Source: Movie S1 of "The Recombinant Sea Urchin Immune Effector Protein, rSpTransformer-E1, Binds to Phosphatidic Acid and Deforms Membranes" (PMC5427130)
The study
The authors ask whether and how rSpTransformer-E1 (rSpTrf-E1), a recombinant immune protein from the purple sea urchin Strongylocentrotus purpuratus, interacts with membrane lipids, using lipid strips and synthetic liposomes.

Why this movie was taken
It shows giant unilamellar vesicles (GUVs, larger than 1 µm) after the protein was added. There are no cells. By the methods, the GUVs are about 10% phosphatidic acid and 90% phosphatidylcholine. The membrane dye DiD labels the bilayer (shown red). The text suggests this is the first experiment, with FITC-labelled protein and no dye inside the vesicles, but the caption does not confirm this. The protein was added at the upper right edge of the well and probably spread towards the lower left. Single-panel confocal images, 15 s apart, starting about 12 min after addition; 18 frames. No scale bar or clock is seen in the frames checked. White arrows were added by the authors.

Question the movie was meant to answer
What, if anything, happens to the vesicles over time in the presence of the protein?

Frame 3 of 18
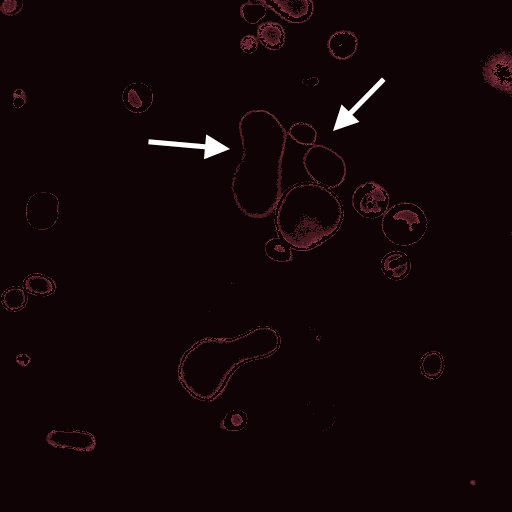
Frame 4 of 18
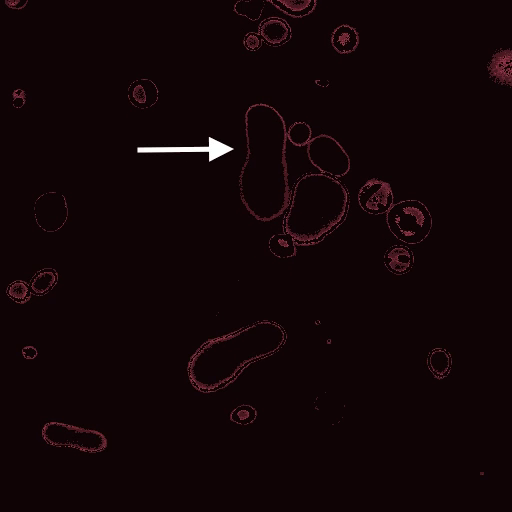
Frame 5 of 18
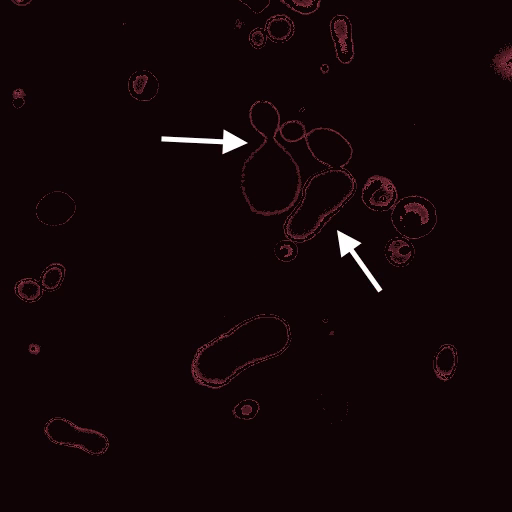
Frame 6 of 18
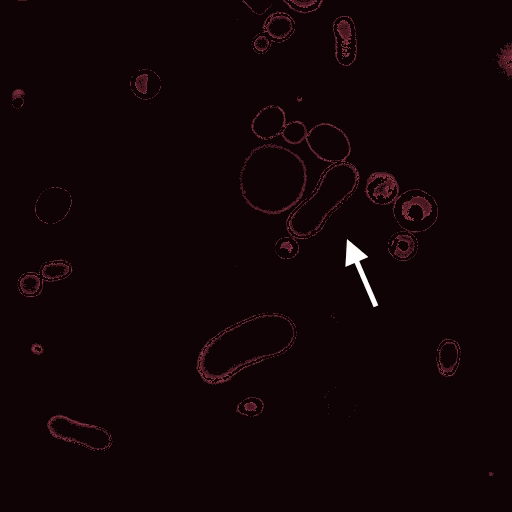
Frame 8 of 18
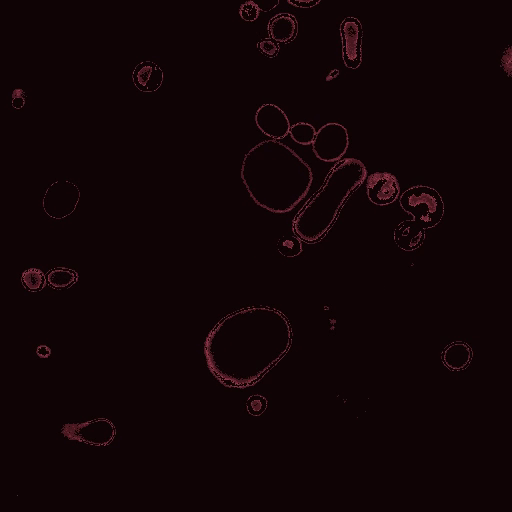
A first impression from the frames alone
Neighbouring vesicles follow opposite curvature programmes: one disc-like, then tubular, then divided outward; the other tubular, then disc-like, then budded inward. Seen: the cluster vesicle goes from a broad round section (frame 3) to a long waisted tube (frames 5 to 10) and two near-round daughters (frame 12). Over overlapping time the lower vesicle goes from cigar to wide circle, then shows a dome and an internal ring. Known: elastic models place tubes and outward buds at excess outer-leaflet area, and discs, cups and inward buds at the opposite bias. Inference: the two may have opposite leaflet imbalance in the same bath, for example from different protein binding, protein entering one lumen, or phosphatidic acid clustering. One uniform outer-leaflet insertion would not easily give both.

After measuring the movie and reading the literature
Two neighbouring vesicles run opposite shape sequences
In one pair of artificial membrane bubbles filmed in the same drop, one went from a wide round outline to a tube that split in two. The other went from two joined lobes through a tube to a wide round outline and then showed small vesicles inside it.

What could not be tested comes first. The movie is one focal plane with membrane dye only, and no other movie or control movie exists. Cause is therefore open, and three-dimensional shape is inferred.

The movie shows lipid vesicles about 12 minutes after a sea urchin immune protein was added. In one pair, outlines change in opposite order. The cluster vesicle (A) is wide in frames 3-4, a waisted tube in frames 5-10 and two round vesicles by frame 12. The lower vesicle (B) begins as two necked lobes, becomes a tube, then a wide round section, and shows inner rings from frame 10. Of five deforming vesicles I followed, only B takes this route.

A is the firmer half. Treated as a body of revolution, its tube and its daughters have the same membrane area within 2%. Two other outward divisions also conserve area, with ratios of 1.01 and 0.98, so three of three testable splits agree. A's earlier wide section is too large for a sphere of that area but fits a disc of the same volume.

B is weaker. Its lobes and tube agree in area, and a sphere of the wide section would need 1.8 times as much, whereas an equal-volume disc needs 0.97-1.07 times. Yet a small round vesicle that did not divide changed apparent area by up to 1.6 times, and another vesicle by 2.2 times, probably through changing focal section. B's tube may thus have been cut off its equator. Rigid rotation is excluded for axisymmetric shapes. A dome on B's rim becomes a free ring between frames 10 and 12, which suggests inward budding, but drift into focus remains possible.

The best reading is opposite drift in area difference in two floppy vesicles, at about 0.6. From established theory, a slight bias separates tubes from discs at their reduced volumes. Charged electroformed vesicles can be asymmetric from preparation, and osmotic change alone can give tubes and inner vesicles. If B's start was fusion, as the authors suggest, its first step is mere relaxation.

The source paper reports budding and invagination separately and attributes both to PA clustering. Reversible outward buds and prolate to oblate to stomatocyte are known. What is left is one reversed pair and the area check. A z-stack with labelled protein and PA, and a buffer-only movie of equally floppy vesicles, would decide.

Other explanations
1. Focus or height change of B (0.25 for B's tube-to-wide step). If frames 1-6 cut B away from its equator, its area was underestimated and the wide section need not be a thin disc. For: the round control vesicle and E changed apparent area 1.6-2.2x; B's wall is thick and grazing in frames 6-9. Against: A's tube, A's daughters and D stay steady over these frames, so no field-wide shift fits, and B's lobes and tube agree with each other. B's outline still changed shape.

2. Rotation of a fixed axisymmetric shape (0.03). A disc keeps its full diameter, yet B's long axis falls 99 to 78 as its short axis grows 38 to 68; A splits.

3. B's inner vesicles drifted into focus (0.3 for this part). For: none seen in frames 1-9 and one plane only. Against: dome on the rim becomes a free ring; outline shrinks.

4. B's start is fusion of two vesicles, as the authors' text and arrows suggest (0.5 for this part). A neck already joins them in frame 1. If so, pear-to-tube is relaxation, and only the later steps oppose A.

5. One stimulus arriving at different times (0.15). Simple delay gives the same order, not the reverse; it needs a biphasic signal.

6. B gained area from an unseen vesicle (0.05). No partner seen.

7. Buffer or osmotic trigger rather than protein (0.3). GUVs were in 2% sucrose and the control was 1 ul PBS. The paper says controls stayed spherical, but Fig. S2 shows stills only, some with non-round sections.

8. Protein in one lumen, or PA clusters with opposite effect (0.2). No direct evidence in this movie.

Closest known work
Nearest: PMC5427130 (opened), the source, which shows each direction separately. Left as new: the reversed order side by side in 1 pair, and the area check (A, C, D).

PMC6096984 (opened, passages): light-switched F-azo GUVs go quasi-spherical to prolate to out-bud and back. Same: reversible route set by spontaneous curvature. Differs: one imposed stimulus in turn, not opposite responses side by side.

PMC9224789 (opened, passages; review): decanoic acid vesicles go prolate-oblate-stomatocyte-sphere after NaOH. Same: B's order. Differs: lipid, stimulus, no opposite neighbour.

PMC6081385 (opened, passages): electroformed charged PC/PG GUVs have leaflet asymmetry and inward tubes, mostly lost after about a day; pure DOPC GUVs with protrusions showed no inward/outward preference. Same: both directions in one sample, and a source of bias. Differs: PG not PA, no such sequences in the passages read.

PMC8785185 (opened, passages): osmotic stress gives prolates, and rinsing gives inner daughters, without protein. Differs: one uniform sequence.

PMC11365108 (opened, passages): POPC/POPA GUV asymmetry and elasticity; no matching dynamics in the passages read.

PMC10859933, PMC8155335 (abstract only): osmotic cycles; budding by solute adsorption.

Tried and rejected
- Edge-on disc reading of A's tube: rejected, needs about twice the area.
- Sphere reading of A's wide section: rejected, needs about 1.5x the area. For B (1.8x) it is disfavoured rather than excluded, given a check.
- Rigid rotation: rejected for axisymmetric shapes.
- Double contour as two membranes: rejected as a probable display effect.
- Round vesicle as a no-change control: it failed as a control, varying about 1.6x in apparent area, and this lowers confidence in B's disc.
- E as a further area test: not usable, one lobe leaves focus.
- Segmentation failed for B in frame 13. A's inner outline is cut by internal membrane in frames 1-3, so it was not used. One script crashed after giving only outer radii for A (medians 26.0, 29.5, 33.8 in frames 1-3); the refit returned nan for frames 1 and 3. That rise may be inflated by neighbouring membranes.
- Ten literature searches: no title or opening described opposite side-by-side sequences.

